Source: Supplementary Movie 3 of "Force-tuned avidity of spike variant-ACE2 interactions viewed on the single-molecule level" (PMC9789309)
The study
The authors use high-speed atomic force microscopy (AFM), single-molecule force measurements and molecular dynamics simulations to study how Spike trimers move and how they bind ACE2.

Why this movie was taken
It belongs to the basic description of isolated Spike without ACE2. By the text, the sample is the purified, prefusion-stabilised soluble ectodomain of the Wuhan-1 reference Spike, made in HEK cells, lying on mica in buffer. There is no fluorescence: brightness shows height. Both panels show the same molecule; the right one adds manually tracked points and their paths. The paper tracked three receptor-binding domains (RBDs), the stalk and the central domain. The movie has no colour key; cyan is probably the centre and magenta possibly the stalk, by analogy with the figure. The text lists this movie as the "downwards" orientation (stalk perpendicular to the surface), but four outer points are tracked, so the orientation is unsure. Printed clock 0 to 19.695 s, 66 frames, about 0.3 s apart (the paper states 154 ms per frame for its figure). Scale bar 20 nm.

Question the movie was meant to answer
Do the parts of a single Spike trimer change position on the surface over time, and if so how far and how fast?

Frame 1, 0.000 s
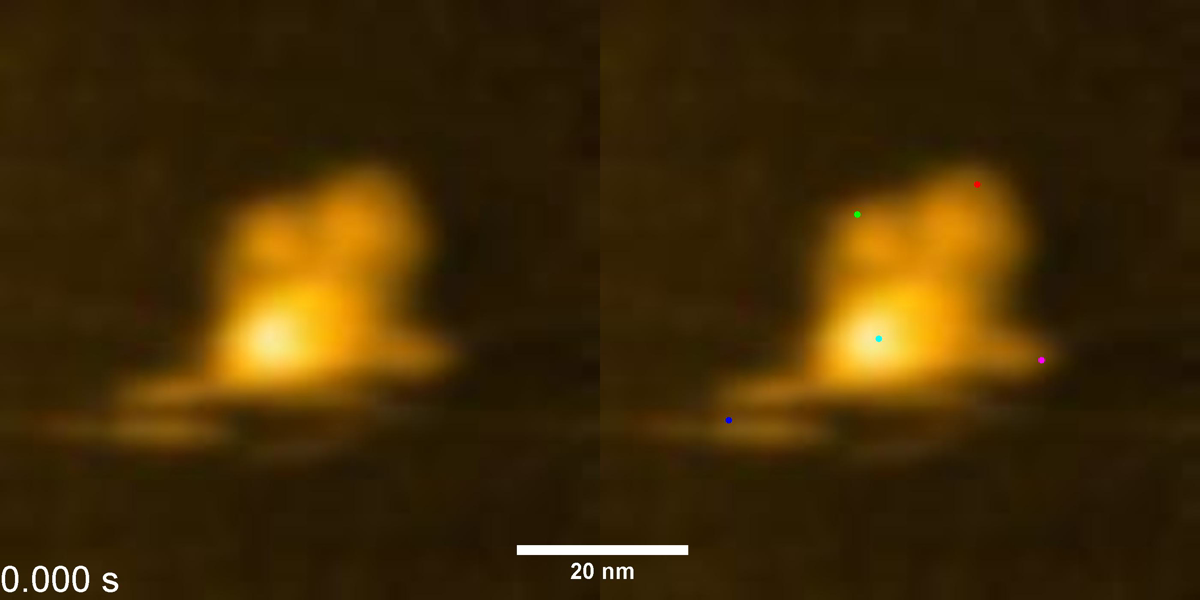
The Spike ectodomain is a trimer, with each protomer contributing an S1 part that carries the receptor-binding domain (RBD) and an S2 part that packs into the central core and the stalk. On a virus, RBDs hinge between a "down" position and an "up" one that exposes the ACE2-binding surface, while joints in the stalk let the head tilt; this flexibility probably helps Spike search for receptor. Here the prefusion-stabilised protein has neither membrane nor ACE2, so any movement should be mostly thermal, restrained by mica and perhaps nudged by the scanning tip. The experiment asks how far and how fast the parts move.

The trimer begins spread out rather than compact. Its highest mass, probably the central domain, rises above two rounded, lower lobes on one side, plausibly two RBDs, with tracked points about 15 and 21 nm from the centre. Two thinner extensions leave the core in roughly opposite directions, each marked about 20 nm out; one may be the third RBD and the other the stalk, but height alone cannot identify them. The longer one breaks into separate streaks, suggesting a loosely held part that shifts between scan lines, although tip drag could do the same.

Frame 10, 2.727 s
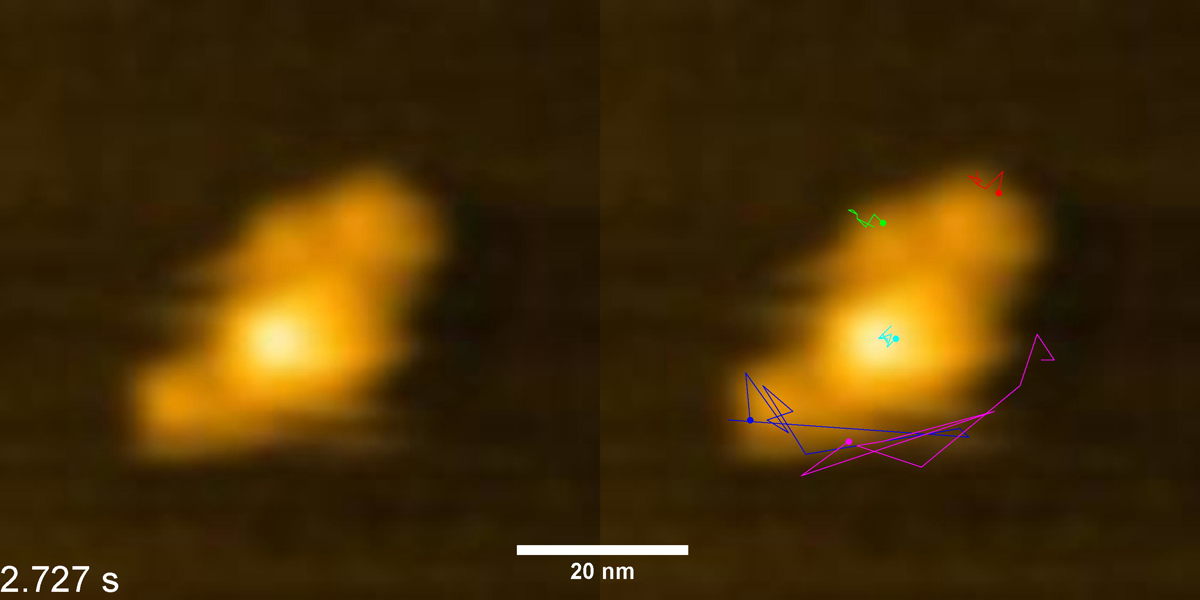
The trimer behaves as a firmly held body with two loose, tethered parts. The core and the two rounded lobes end only about 2 to 3 nm from where they began, so the whole molecule shows no drift or tumbling here. The two thin extensions instead sweep around the same side of the core. One is tracked across about 28 nm in the first step and is back on its own side by 0.909 s. The other leaves its original side by 1.212 s, is back near it at 2.121 s, then crosses again in a 24 nm step, so it shuttles rather than settling across.

Flexible links to the core, with weak contacts to mica that break and re-form, probably allow this thermal swinging, while the two steadier lobes may simply adhere better. The loose parts cover tens of nanometres within one frame, so their real motion is undersampled and their identities could be swapped where the tracks cross. Tip pushing could also contribute. By 2.727 s one side has gathered into a rounded lobe, perhaps a third RBD settling or both loose parts lying together.

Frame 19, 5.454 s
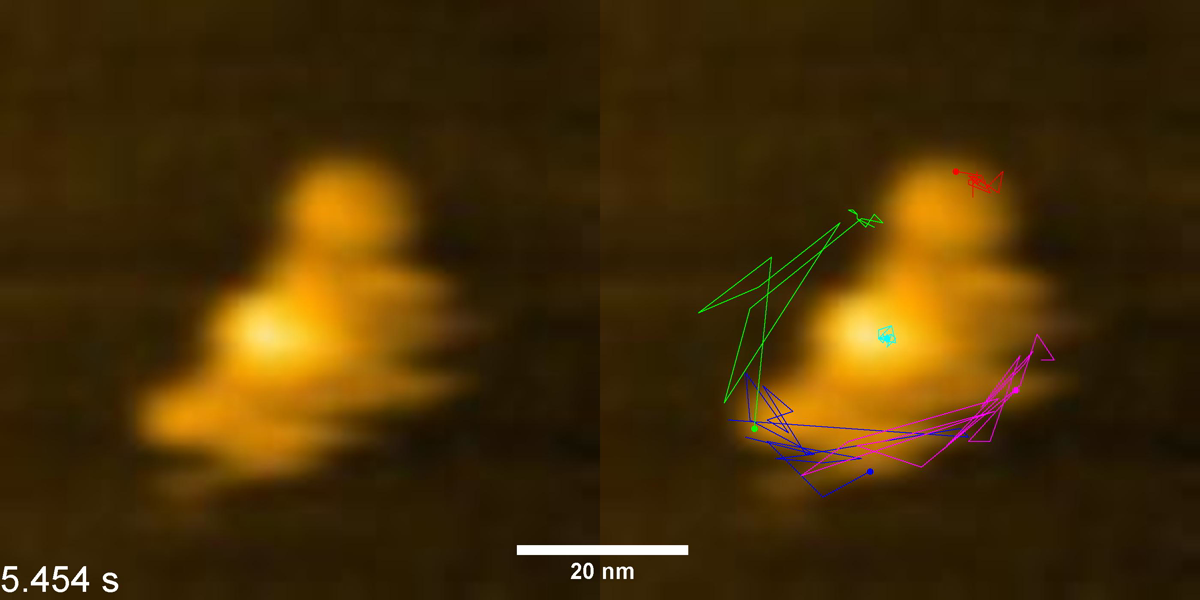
A third part of the trimer has come loose, which corrects the earlier picture of two steadily held lobes. The lobe nearer the core stays put until 3.030 s, then swings down the core's flank by 3.636 s and is back by 3.939 s. It rests there for about two frames, leaves again at 4.545 s, stretches to about 22 nm from the centre at 4.848 s, and ends about 28 nm from where it began. A long rest and a short one, each ended by a sudden jump, suggest that a weak contact with mica or a neighbouring domain broke, briefly re-formed and broke again. The tip may have helped, since the stretched form lies along the scan lines.

The core stays within about 2 nm, and the outermost lobe, now exposed on a neck, shifts only about 5 to 6 nm, so these two probably anchor the molecule. The other loose parts keep swinging, one returning to the far side by 3.030 s. Such reach exceeds the few-nanometre RBD displacement seen in cryo-EM structures, but it matches other high-speed AFM of Wuhan-1 Spike on mica, where RBD tips extend about 20 nm from the centre (PMC13528683). Splaying on a surface is therefore usual for this protein, and probably involves more of S1 than the RBD hinge alone.

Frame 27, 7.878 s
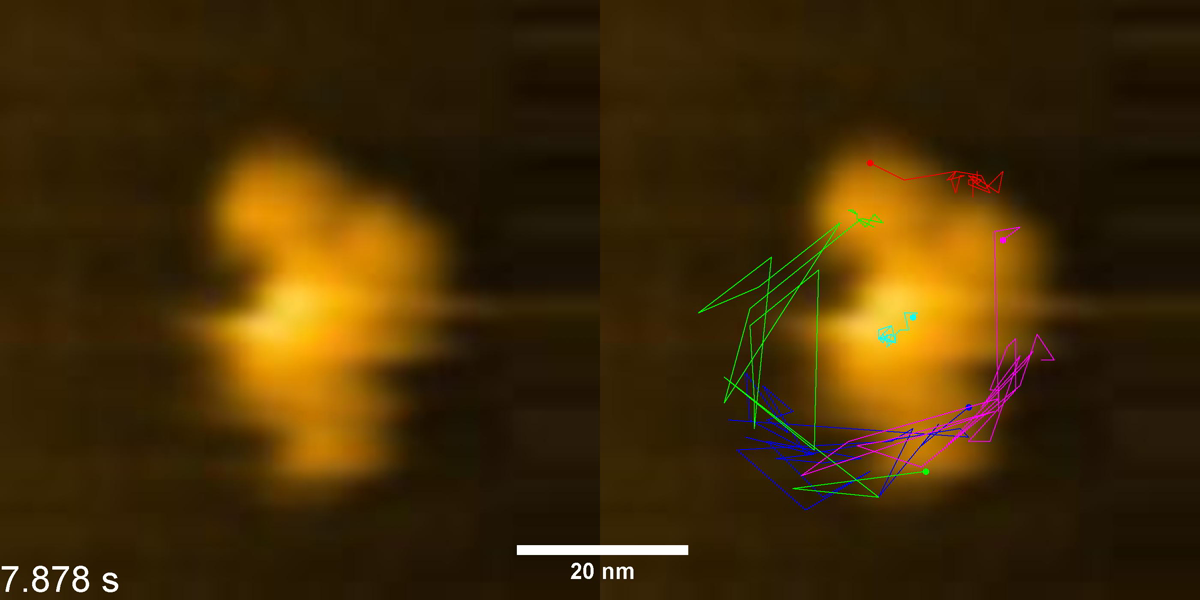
The trimer loses its steadier footing and seems to turn on the mica. Until 6.666 s only the loose parts swing, one appearing at 5.757 s as a patch apart from the core, its link probably too thin or mobile to resolve. The core has shifted about 2 nm by 6.969 s. At 7.272 s the part that had swept the opposite flank jumps about 21 nm toward the outermost lobe, and by 7.575 s that lobe has slid about 6 nm. By 7.878 s the part beside it has become a second rounded lobe, while the first is about 10 nm from its start.

This corrects the earlier view of lobe and core as lasting anchors: their hold was only longer-lived. All four outer parts end about 40 to 60 degrees further around the core in the same sense. That is measured within the molecule, so it suggests partial rotation after surface contacts gave way, though independent swings, swapped tracks or tip pushing could mimic it. The core's own shift of about 4 nm is less certain: the edge of the scan now enters the image, so the frames have probably been re-centred on a molecule that was travelling, or being carried, across the scan area.

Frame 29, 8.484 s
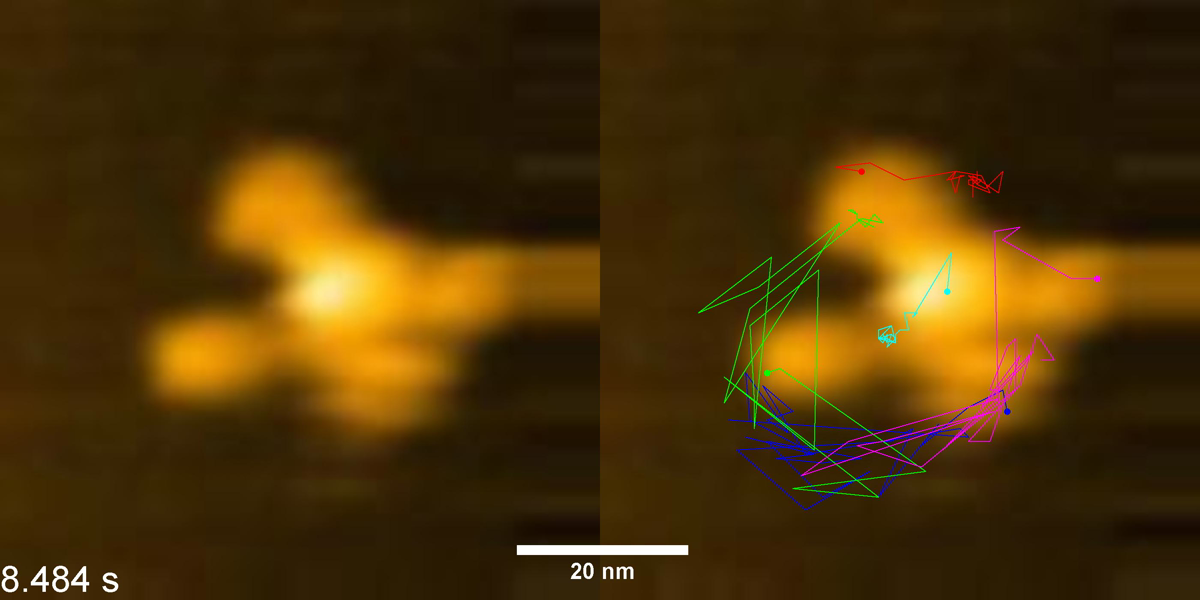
The trimer opens into its most clearly splayed form so far, with four outer parts radiating from the core. The core lurches about 9 nm by 8.181 s, then returns roughly half that distance, while the outermost lobe shifts only about 4 nm and comes most of the way back. The line joining them turns by nearly 40 degrees in one step at a nearly constant 17 to 19 nm, so core and lobe really pivot about each other. How far the whole body travelled is unclear, because the blank border at the scan edge is widest here and the frames were probably re-centred.

The part that had hung opposite that lobe swings about 21 nm by 8.181 s, first as a thin, streaky arm with separate fragments behind it, probably because it moved during the scan. By 8.484 s it has rounded up in almost the same place, suggesting that it has stuck to mica. Another arm extends about 12 nm outward, but it reaches the scan edge, so its true length is unknown.

The outer parts no longer turn in a common sense, which weakens the earlier rotation idea: independent tethered motions explain this interval better. The core, which looked lower at 7.878 and 8.181 s, is back to its usual height by 8.484 s, perhaps after tilting while it moved.

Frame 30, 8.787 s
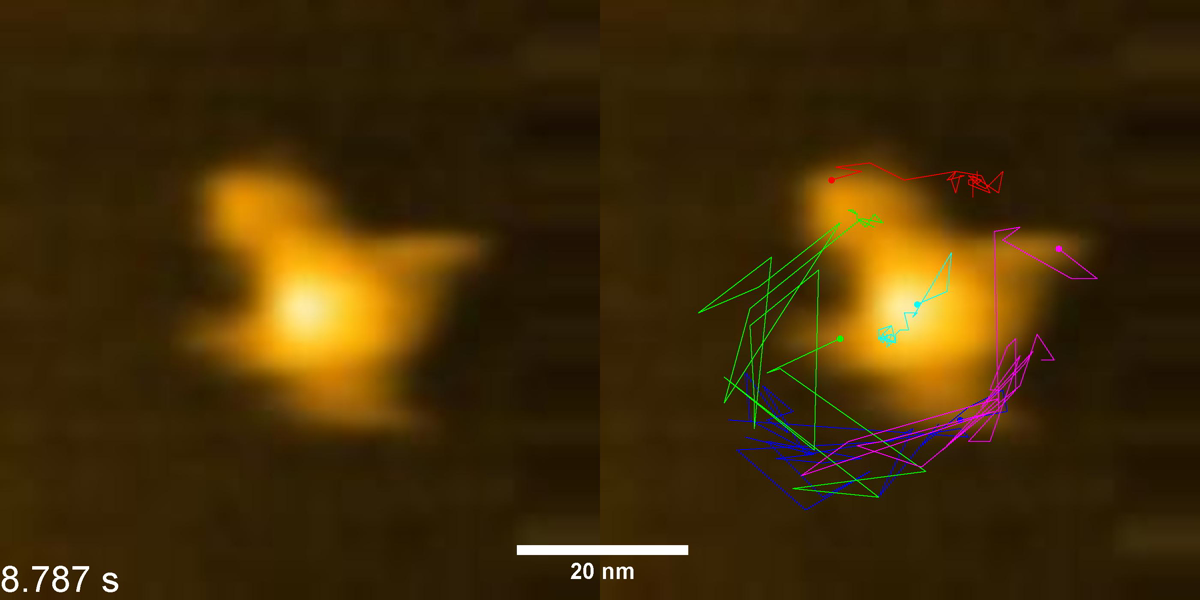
The trimer pulls back into a more compact form, mainly because one splayed part folds in. The part that had rounded up as a separate lobe moves about 9 nm inward, shortening its distance from the core from about 23 to 10 nm and leaving only a faint, thin projection. This corrects the earlier suggestion that it had stuck to mica: any hold lasted no more than a frame or two. Its mass probably now lies against the core, which looks broader, although a fast-moving arm could also be poorly sampled.

The core and the outermost lobe shift together by about 4 nm in nearly the same direction, keeping their separation near 17 nm, and the other two arms share part of the shift. A body sliding on weak contacts would do this, but so would stage drift or re-centring of the frames, which still show the scan edge; the inward fold is the safer finding. One arm, previously cut off at that edge, now ends about 18 to 20 nm from the core as a thin spike, which suggests it is still loosely held.

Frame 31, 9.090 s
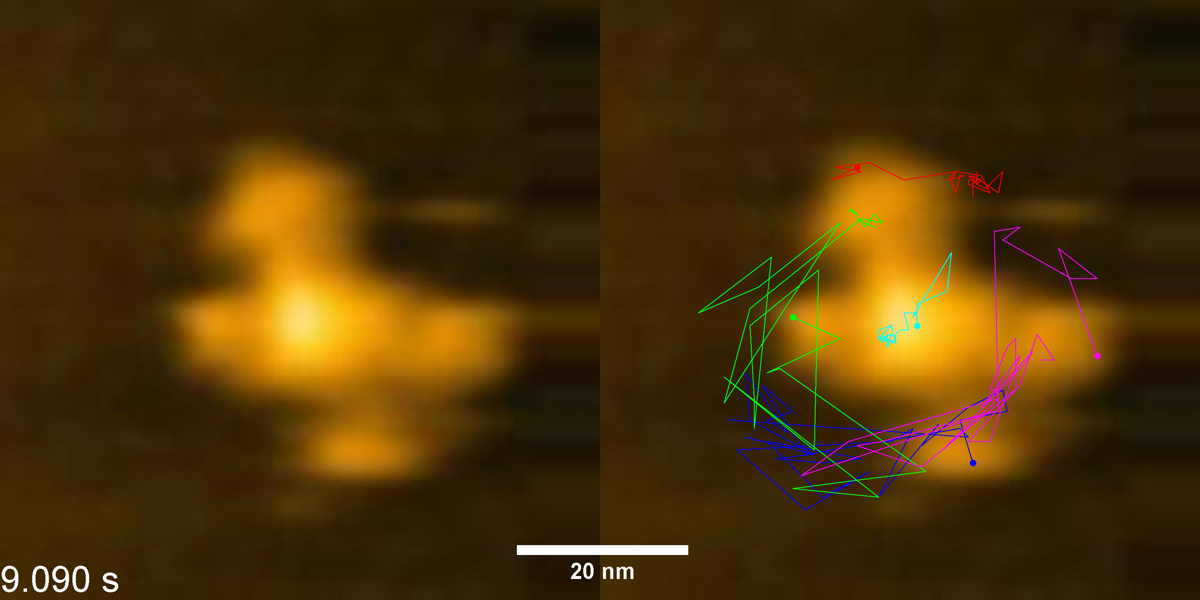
The trimer reopens within one frame, so the compact form was brief. All four outer parts now lie about 2 to 5 nm farther from the core. The part that had folded in comes back out as a rounded lobe about 14 nm from the centre, and the core looks lower and narrower, which supports the idea that this mass had been resting against it.

The spike-like arm makes the largest move: it swings about 13 nm around the core and becomes a broad lobe, suggesting a firmer hold on mica, although it lies at the scan edge. An isolated streak near its former position may be the same arm caught before it moved, implying a swing faster than the frame time. The part next to it shifts about 5 nm and is joined to the core only by a faint bridge, probably a thin or mobile link.

The core shifts only about 2 nm and the outermost lobe about 3 nm, in different directions. Separate flexing of tethered domains explains the frame better than another whole-body slide, though tip forces could contribute.

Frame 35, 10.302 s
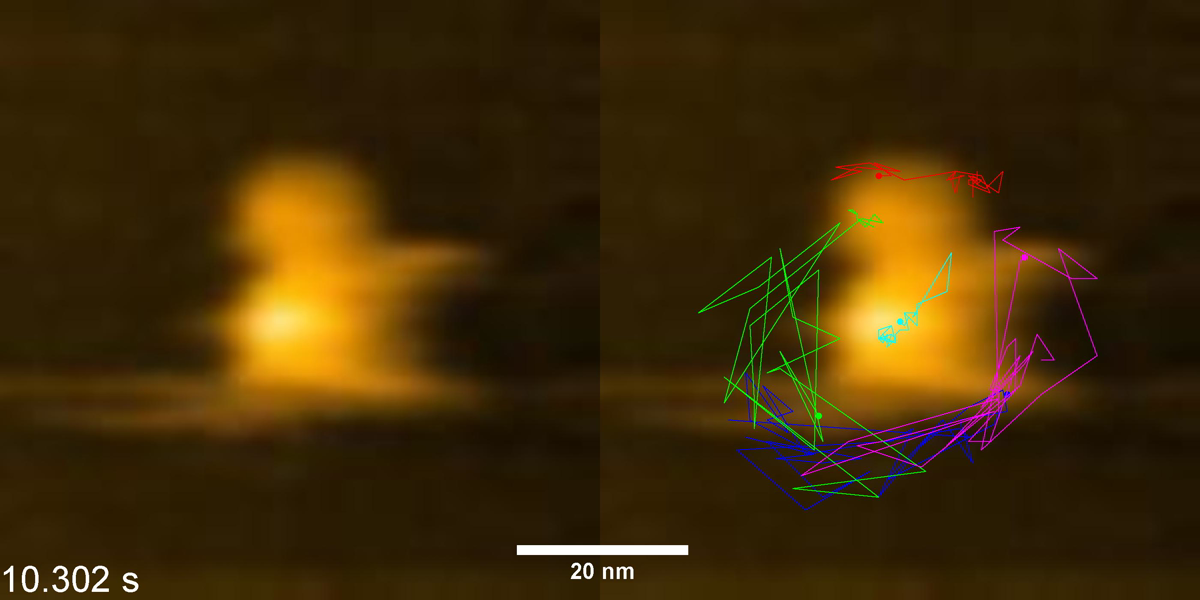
The trimer settles into a split behaviour: the core and outermost lobe stay near their places, while the other three parts keep swinging. The core ends about 2 nm and the lobe about 3 nm from their 9.090 s positions, although the lobe first rocks about 5 nm and returns most of the way by 9.696 s. This pair is therefore slower rather than fixed, and the large swings do not need the whole body to move.

By 9.393 s the arm that had broadened into a lobe has folded in beside its neighbour, so its suggested firmer hold lasted no more than about one frame. At 9.696 s all three mobile parts are tracked in a broad mass opposite the outermost lobe; by 9.999 s they have scattered. One jumps about 23 nm to the core's flank and stays there within about 1 nm, but as a thin spike, so it is probably only partly held. A similar spike was already there at 9.696 s, leaving its identity uncertain.

At 10.302 s the mass ends abruptly in long streaks, suggesting parts moving mid-scan, perhaps pushed by the tip.

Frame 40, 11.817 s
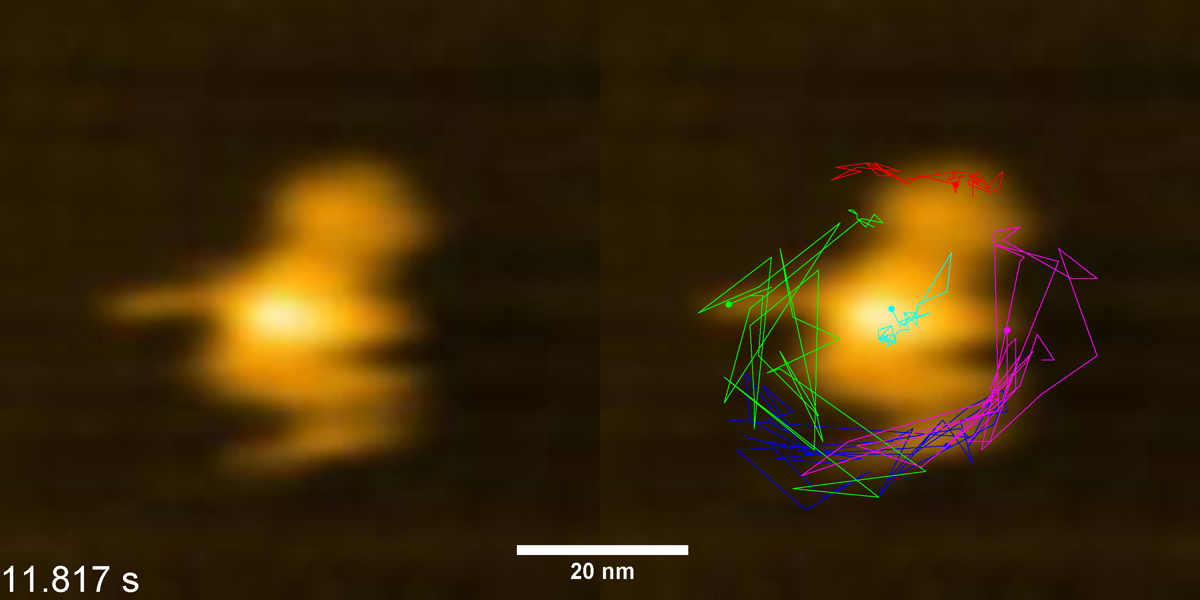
The outermost lobe pivots about the trimer's core, so the core is now the steadier hub. The lobe slides back about 6 nm between 10.605 and 10.908 s, pauses through 11.514 s, then moves about 4 nm more, while its distance from the core stays near 16 to 19 nm. It ends close to its original side, which shows that its 7.878 s displacement was reversible. The core lurches 3 to 4 nm at 10.605 s but ends within about 2 nm, so a flexible neck on weak mica contacts probably explains this better than whole-body rotation.

One arm climbs the core's flank, hovers there from 10.908 to 11.514 s, then thins to a spike about 19 nm out. The opposite spike persists to 10.908 s and is gone by 11.211 s, its tracked point jumping about 17 nm. Another part shuttles past the core, jumping about 12 then 15 nm in the last two frames, sometimes as a detached patch, implying an unresolved link. Tip pushing or swapped tracks remain possible.

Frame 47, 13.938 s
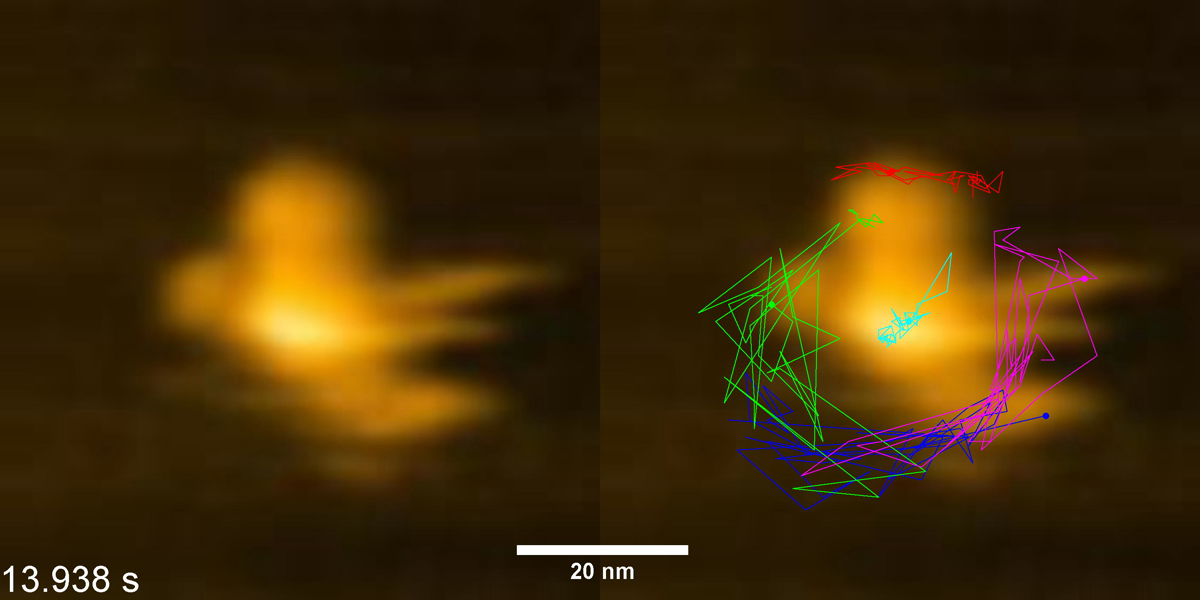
The trimer's outer parts now flex within separate sectors around a fairly steady core, instead of trading sides as they often did before. The core stays within about 4 nm of its 11.817 s position. The outermost lobe rocks about 6 nm to one side by 12.423 s, returns most of the way by 12.726 s, then swings out again, ending about 8 nm away. This second reversible excursion supports the flexible-neck pivot. At 13.332 s the lobe loses its round outline and is drawn into a sideways streak, so even this slower part was probably moving during the scan; it is round again one frame later.

One flanking arm tucks in to about 13 nm from the core at 12.726 s, reaches out to about 22 nm one frame later, and ends as a rounded lobe about 16 nm out. The opposite arm remains mostly thin, ending near two parallel spikes that may be one arm caught twice during scanning. The part opposite the lobe is the most mobile: it jumps about 15 nm into a detached patch at 12.120 s, returns, then swings about 17 nm in the last frame. Its link is probably the loosest or least adhered, though tip pushing could contribute.

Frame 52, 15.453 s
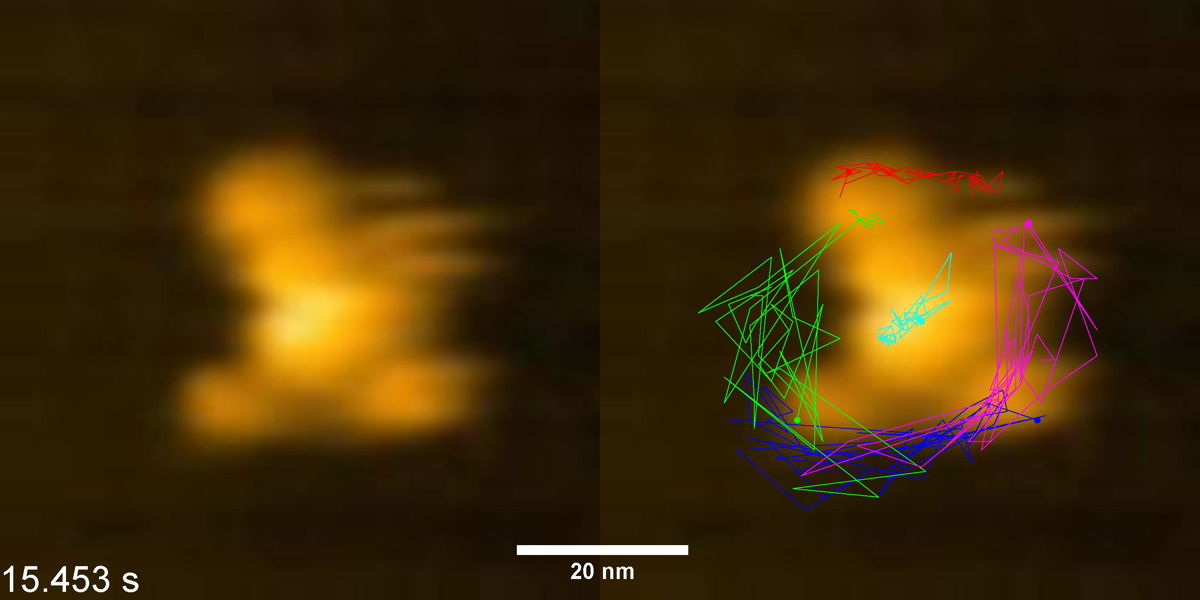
The trimer's core and outermost lobe swivel like a jointed pair and then partly recover, while the other three parts keep swinging. Between 14.544 and 15.150 s the lobe moves about 6 nm to one side as the core shifts the opposite way, up to about 6 nm from its starting place. Their separation stays near 16 to 18 nm, so their axis turns roughly 30 degrees, or about 40 from 13.938 s; by 15.453 s the core is back within about 2 nm. Because the turn is between two parts of the molecule, a coupled pivot fits better than drift, though re-centring of frames could share the motion between the two and tip forces may help.

The part opposite the lobe appears to sweep about 30 nm by 14.241 s and return, which weakens the last note's separate-sector picture. However, another tracked arm lands within about 2 nm of its vacated site, so swapped tracks could create that jump.

By 15.453 s two rounded lobes flank the core, perhaps briefly adhered, while another arm appears only as parallel streaks, probably moving during the scan.

